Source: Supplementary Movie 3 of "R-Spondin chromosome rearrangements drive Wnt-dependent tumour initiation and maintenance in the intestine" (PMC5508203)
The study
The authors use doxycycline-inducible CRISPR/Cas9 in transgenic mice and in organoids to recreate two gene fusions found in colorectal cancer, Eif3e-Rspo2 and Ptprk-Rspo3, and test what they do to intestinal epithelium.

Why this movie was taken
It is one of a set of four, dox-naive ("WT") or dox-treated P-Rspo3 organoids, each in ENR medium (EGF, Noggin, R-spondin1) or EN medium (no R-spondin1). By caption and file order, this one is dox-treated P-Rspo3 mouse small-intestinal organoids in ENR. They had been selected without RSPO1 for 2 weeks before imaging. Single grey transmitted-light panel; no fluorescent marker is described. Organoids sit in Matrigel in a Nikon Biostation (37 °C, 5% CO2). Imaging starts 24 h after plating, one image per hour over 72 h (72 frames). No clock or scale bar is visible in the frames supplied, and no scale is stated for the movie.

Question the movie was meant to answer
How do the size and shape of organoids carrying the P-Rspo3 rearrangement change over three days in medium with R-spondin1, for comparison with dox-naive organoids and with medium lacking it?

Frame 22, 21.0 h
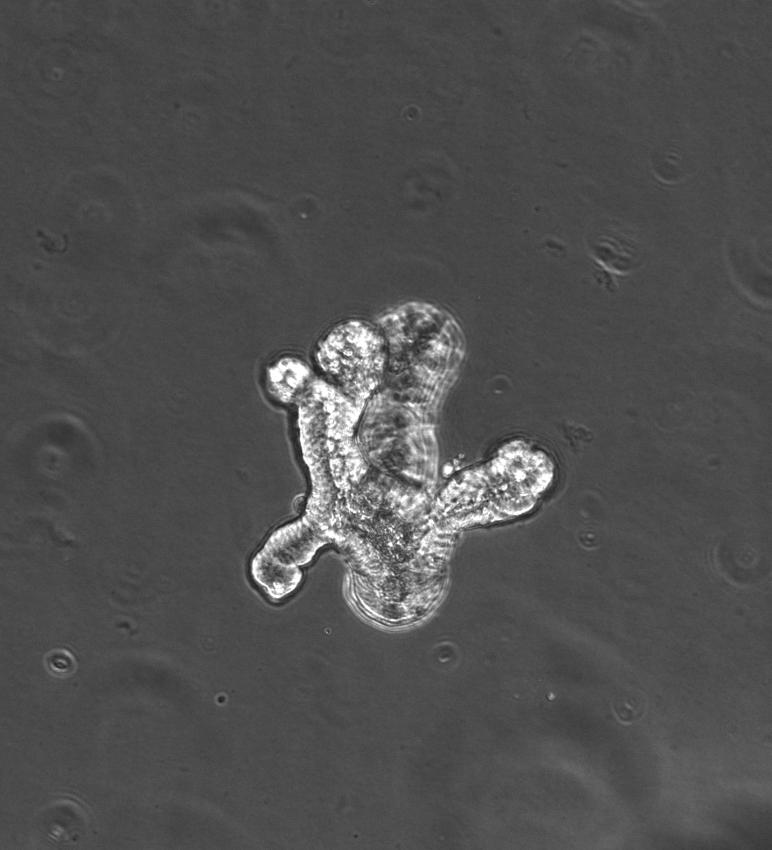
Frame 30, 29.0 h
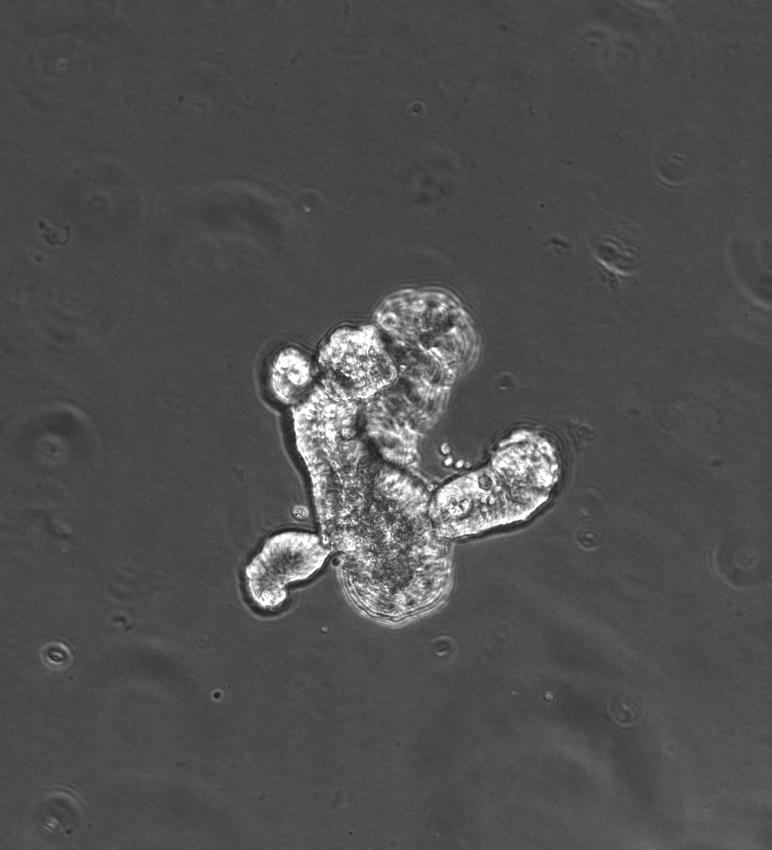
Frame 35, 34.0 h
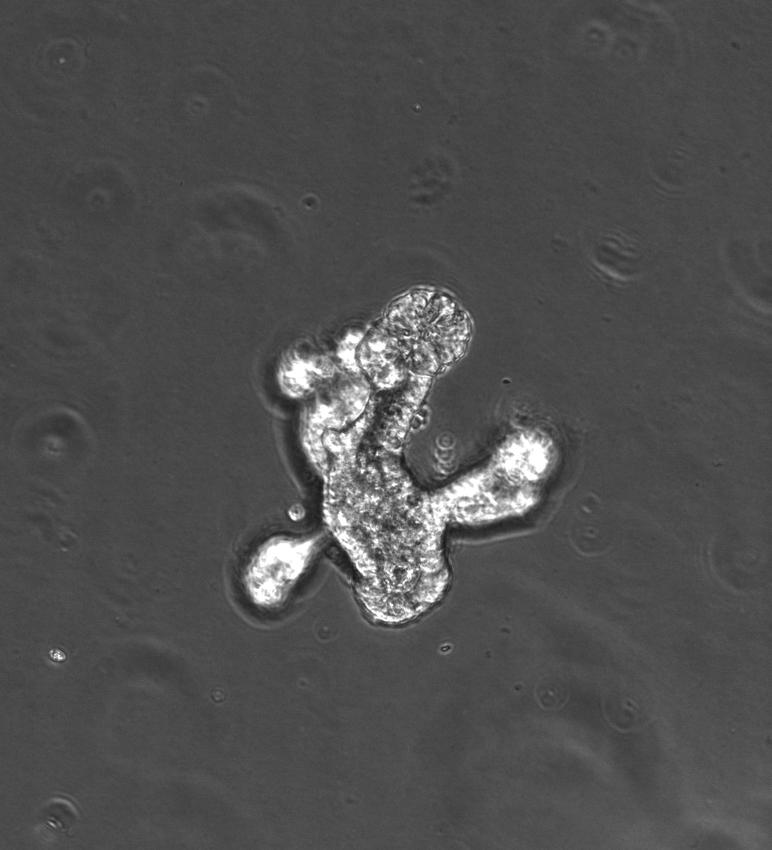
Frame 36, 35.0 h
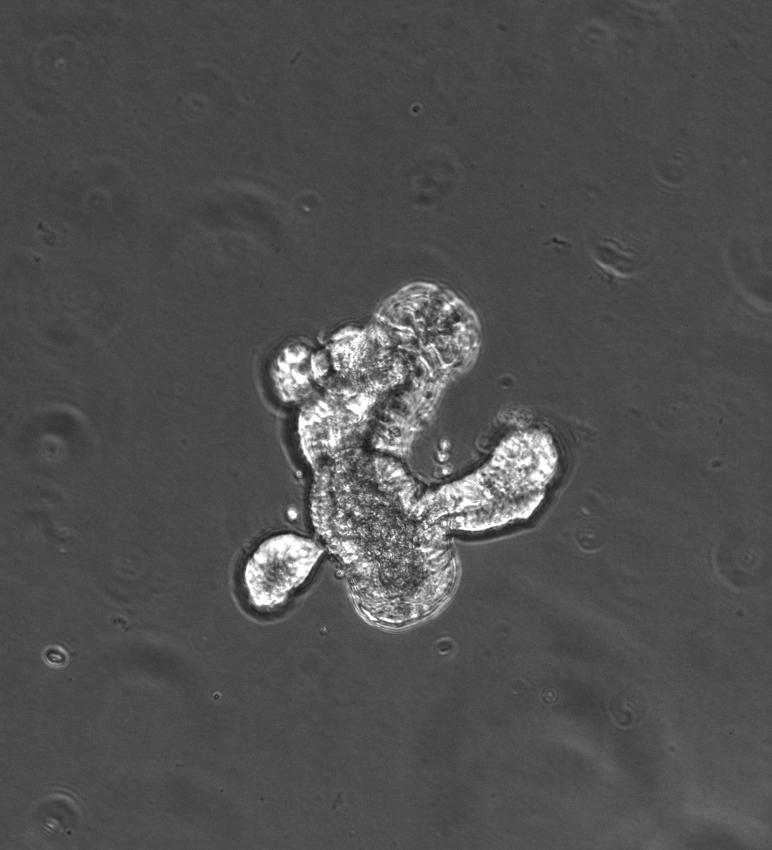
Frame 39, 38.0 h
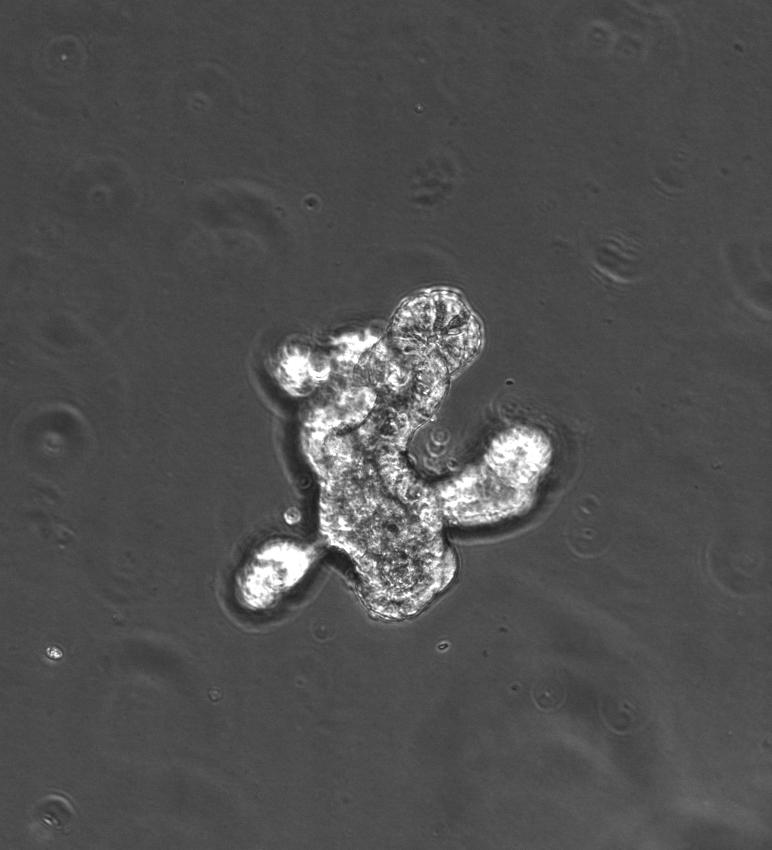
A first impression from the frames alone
Transient notches recur near the same bud positions and can relax within about an hour. Seen: the youngest bud is notched behind its tip at 21 h, smooth at 22 h, and notched again on the same side at 28 to 29 h, then rounded by 30 h. The long bud had a short-lived waist at 7 h, a deep notch at 46 h, easing at 47 h, and a longer-lasting cleft from about 50 h. Inference: this is too quick and too reversible for division alone. It suggests local contractile or buckling events at weak spots, without any muscle, with some events later becoming stable clefts. A ratchet in which repeated folding precedes partition would be a testable idea for how crypt division starts. Hourly sampling cannot show whether there is a rhythm.

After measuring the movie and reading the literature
Gut organoid bud briefly pinches, then relaxes
A bud on one mouse gut organoid formed a sharp side notch that vanished within an hour and later a second that halved within an hour, and an unedited organoid showed a similar brief notch, but that these notches start bud splitting is not shown.

First, what could not be tested: contraction, buckling, rhythm and a ratchet all need faster 3D imaging with myosin or lumen markers, or inhibition. None exists here. The one possible notch-to-cleft sequence is confounded by focus.

What is seen is smaller. In one bud of one P-Rspo3 organoid, a smooth flank at 20 h is sharply notched at 21 h and smooth at 22 h (1.3, 6.5, 1.5 px, four thresholds). A second notch builds over 27-29 h to 6.8 px and halves at 30 h, leaving a dent. The halo, which reports focus, matches between notch and relaxed frames in both cases, though the first notch's appearance coincides with a halo change. The tip position and bud area stay steady at 20-22 h, arguing against a tilt. So 2 of 5 brief deepenings pass the focus check, and 1 of those 2 returns to baseline.

The long bud's three events are weaker. At 7 and 13 h the notch appears in exactly the frames where the halo fades. At 46 h an existing bend deepens, eases, and deepens again from 49 h, 9 px away; but 46 and 49 h are also locally the sharpest frames. This is the only notch before a lasting cleft, 1 of 5. Neither focus-checked notch led to a visible cleft (0 of 2), although that bud later goes out of focus.

'Same position' is also weaker than reported. The narrowest level is 44 px from the tip at 21 h and 32-36 px at 29 h, and the opposite flank dents at times. That suits bending or partial constriction of a level better than a fixed weak spot.

The fusion is not required: a dox-naive ENR bud notches at frame 24 (3.3, 8.9, 2.6 px at threshold 30), though relaxation is weak at the lowest threshold. A second dox-naive candidate failed on rechecking. P-Rspo3 EN is suggestive only, and dox-naive EN has no buds.

The source paper reports similar morphology and budding rate only. The nearest paper opened, PMC7903752, describes luminal constriction, retracting ducts and 30 min to 2 h size oscillations in other organoids. Crypt actomyosin feedback in 15-30 min is known. What remains new is a brief side notch on intestinal buds, three measured events in two organoids: a modest, ordinary-looking shape fluctuation.

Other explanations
1. Tilt or rotation of a bent bud: about 0.2 for the young bud, 0.35 for the long bud. Against at 20-22 h: tip projection 232.6 px in all three frames and near-constant bud area. For: 2D view, tip-point jump in a check, long bud bent and its tip blurred.
2. Focus change altering the outline: about 0.1 for the young bud, since relaxation occurs at matched halo; about 0.4 as a contributor for 7, 13 and 46 h.
3. Lumen deflation: about 0.1. Size oscillations of 30 min to 2 h are published in other organoids (PMC7903752); whole area does not drop at 21 or 29 h, but bud lumen is not measured.
4. P-Rspo3 effect: below 0.05 as a requirement; one event in dox-naive ENR.
5. Fission itself: does not explain notches that reverse, but is the likely account of the lasting 49 h indentation and of the dox-naive tip notch from frames 6-8 that becomes two buds.
Rivals 1-3 can act together.

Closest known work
PMC7903752 (opened, passages), nearest: pancreas and cholangiocarcinoma organoids show 30 min to 2 h size oscillations, luminal constriction, spontaneous budding and retracting duct-like structures. Same: quick reversible muscle-free shape change. Differs: tissue and whole-lumen scale. Left as new: brief reversible notches on the side of an intestinal bud, two focus-checked events in one bud plus one in a dox-naive bud.
PMC11999871 (opened, passages): mouse intestinal crypt bistability; actomyosin feedback in 15-30 min; blebbistatin opens budded crypts. Differs: driven crypt opening, not spontaneous side notches.
PMC13525618 (opened, passages): Myh9 contributes to patterned crypt fission. Differs: no reversible notching in the passages read.
PMC4922642 (opened, passages): cell positions in fission; its model assumes a buckled layer cannot revert to a circle.
PMC10473498 (opened, passages): organoid shape metrics, nothing on notches.
PMC12164025: abstract only.

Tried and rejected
Tip-centred kymograph: tip choice jumps, so its position match was dropped for width-minimum levels. Long-bud 7 and 13 h as clean events: rejected after the focus test. Dox-naive base notch at frame 29: rejected after thresholds; I had counted it earlier. Automated event rate: rejected because the round-organoid control gives false concavities. Same material site for 7 h and 46 h: rejected, no landmark over 39 h. Position clustering: too few events. Volume check at 46 h: mask error. One script stopped early; its long-bud part was rerun. Eight literature searches found no direct report; closed papers could not be read.

